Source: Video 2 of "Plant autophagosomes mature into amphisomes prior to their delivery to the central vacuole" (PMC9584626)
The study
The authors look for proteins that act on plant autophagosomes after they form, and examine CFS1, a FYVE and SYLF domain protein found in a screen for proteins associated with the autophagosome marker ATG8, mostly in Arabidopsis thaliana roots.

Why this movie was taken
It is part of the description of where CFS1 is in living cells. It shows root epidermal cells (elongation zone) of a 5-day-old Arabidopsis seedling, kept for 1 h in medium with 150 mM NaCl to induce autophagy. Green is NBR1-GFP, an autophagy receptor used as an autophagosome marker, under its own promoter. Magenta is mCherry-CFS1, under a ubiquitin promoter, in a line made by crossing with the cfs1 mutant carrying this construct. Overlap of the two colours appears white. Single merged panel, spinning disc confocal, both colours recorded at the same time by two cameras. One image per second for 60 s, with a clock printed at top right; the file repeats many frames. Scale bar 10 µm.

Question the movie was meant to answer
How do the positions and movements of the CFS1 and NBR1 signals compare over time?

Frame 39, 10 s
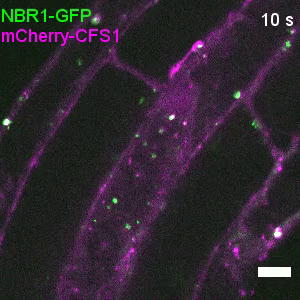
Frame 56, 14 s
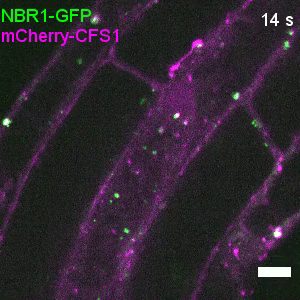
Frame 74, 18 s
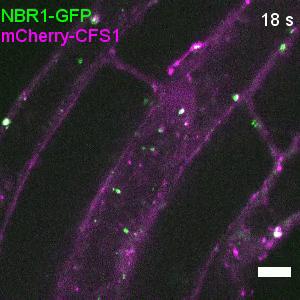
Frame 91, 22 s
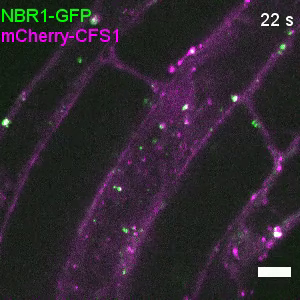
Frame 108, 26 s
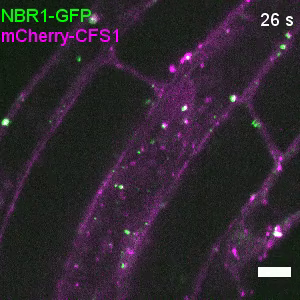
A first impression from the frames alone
A CFS1-rich strand thins, beads and draws in around an NBR1 core, leaving two rounded bodies that then stay still. Seen: a CFS1 strand roughly 11 µm long with NBR1 at one end narrows in the middle, forms beads from about 14 to 22 s, and shortens. By about 29 s it is one round CFS1-rich body with NBR1 inside and one CFS1-only bead about 5 µm away. Both then hold almost still to 60 s while nearby bodies move. Known: CFS1 has PI3P- and actin-binding domains. Inference: a CFS1-bearing tubule or row of endosomes may pearl and gather onto an NBR1 autophagosome, giving an amphisome-like hybrid. Crowded cytoplasm or vesicles sliding along an actin cable could look similar. The NBR1-centred outcome and the abrupt stop are not explained by the background.

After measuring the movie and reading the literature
CFS1 strand shortens, carrying an autophagy body along
In one salt-treated root cell (one event in four movies), a roughly 14 µm strand rich in the autophagy protein CFS1 parts near one end and shortens over about 12 seconds, moving an NBR1-marked body along it and leaving separate round bodies; the cause is untested.

What cannot be tested comes first. The movie is one merged optical section with two markers, so membrane continuity, depth and the force involved are unknown. The event was seen once: 1 strand in 1 cell, 1 of 4 movies. The detector that finds it here finds no comparable object in Videos 1, 3 and 4.

What is seen is solid. Along the edge of an elongation-zone cell lies a CFS1-rich strand of about 14 µm with an NBR1 body at its upper end. Repeats and drift do not explain what follows. The strand lengthens slightly, its lower tip parts at about 17 s, and the rest shortens: the NBR1 body travels 6.5 µm at 0.51 µm/s while the lower CFS1 piece advances 1.7 µm to meet it. Left behind are an NBR1-containing CFS1 body, a CFS1-dominant bead about 4.7 µm away and a third, dim bead the first reader missed.

Measurements against a neat story: displayed CFS1 falls from about 37,000 to 18,000, and clip-tolerant fits do not recover it. NBR1 green falls by about a third from 16 to 28 s, so some focus change or bleaching is likely. The neck exceeds all of a parallel cytoplasm line in 19 of 23 seconds, yet breaks up at stricter cuts, and a newly opened gap looks almost the same as the neck, so short gaps would be missed. The final stillness is common: 16 of 23 long-tracked CFS1 puncta also stay within 0.6 µm. The CFS1-only bead later shows weak green.

Best explanation, inferred (about 0.55): one connected CFS1-coated structure, perhaps a tubule, retracted after parting. Convergence from both sides and the vanishing neck favour this over bodies sliding on a decorated actin cable (about 0.2), though actin may still pull. Partial loss of focus and an overexpression condensate remain open. Calling it an amphisome intermediate goes beyond the evidence (about 0.2).

The source paper uses Video 2 only to say CFS1 and NBR1 move together. Its matching still, Fig. S1I, shows puncta and no long strand; nor do Figs 1, 7, 8, 10, S3 and S5. Reviewers' splitting comment concerns Video 4. Tubule fission is known at animal endosomes (PMC3091875). What remains new is a single plant strand of this size, CFS1-rich and carrying NBR1. Raw two-camera z-stacks with a membrane and an actin marker would decide.

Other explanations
(1) Separate bodies drawn together along an actin cable that CFS1 decorates (its SYLF domain binds actin). For: steady 0.5 µm/s, split neck at strict cuts. Against: the neck line disappears as the bodies meet, and they approach from both sides. About 0.2; untested without an actin marker.
(2) A tilted strand or fold partly leaving focus. For: CFS1 falls by half and NBR1 green by a third during the event. Against: the NBR1 peak stays near the display limit through s28-46, the core is trackable throughout, field drift is smooth, object far brighter than cytosol. About 0.12 as the whole explanation, likely as a contribution.
(3) Liquid-like condensate or overexpression aggregate that necks and rounds. For: mCherry-CFS1 under a ubiquitin promoter, very bright, rounding. Against: a thread kept for 16 s. About 0.1.
(4) Labelled stromule or ER body: similar shapes known, no reason for NBR1. About 0.03.
(5) Repeats, drift or channel offset: excluded as the cause. Clipping limits intensity claims.

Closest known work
Nearest opened: PMC9584626 (source, passages and figures): same proteins, salt and cells; CFS1 on amphisomes by EM, and in Video 4 a punctum that splits. New here: one micrometre-scale strand that parts and shortens with an NBR1 body.
PMC3091875 (opened by passages): in animal cells transferrin tubules pinch off at the root from EGF-containing endosomes; tubule fission is thus known. Differs: animal early endosomes, no NBR1 or CFS1, the tubule leaves instead of being drawn in.
PMC5561093 (opened): CFS1 binds PI3P and actin; no strand in the passages read.
PMC10050702 (opened): FYVE2/CFS1 and FYVE3; no tubule passage.
PMC6853982 (opened): VAP27-1 expression stops AtEH1/Pan1 autophagosomes at ER-plasma membrane contacts; bears on stillness only.
PMC11525194 (opened): FREE1 condensates cut endosome membranes; no tubule passage.
PMC10063618 (abstract only): FREE1 in autophagosome closure.

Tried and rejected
First kymograph axis missed the upper strand; redrawn. Band sum of CFS1 in a check rejected, strand drifted into its background; masked sum used. A check band green also suggested a constant NBR1 signal; the spot-based sum in a check shows a fall, so my earlier claim of steady focus is withdrawn. Duplicate filter of a check lost frames; resampled. Video 4 hit in a check is most likely clock text. Misplaced green reference spots redone: two of the reference spots fade, two change little or modestly, so bleaching is unresolved. Conservation of CFS1 and unusual stillness: tested, not supported. Searches for plant tubular structures in atg9 mutants, recalled from memory, found no relevant paper.

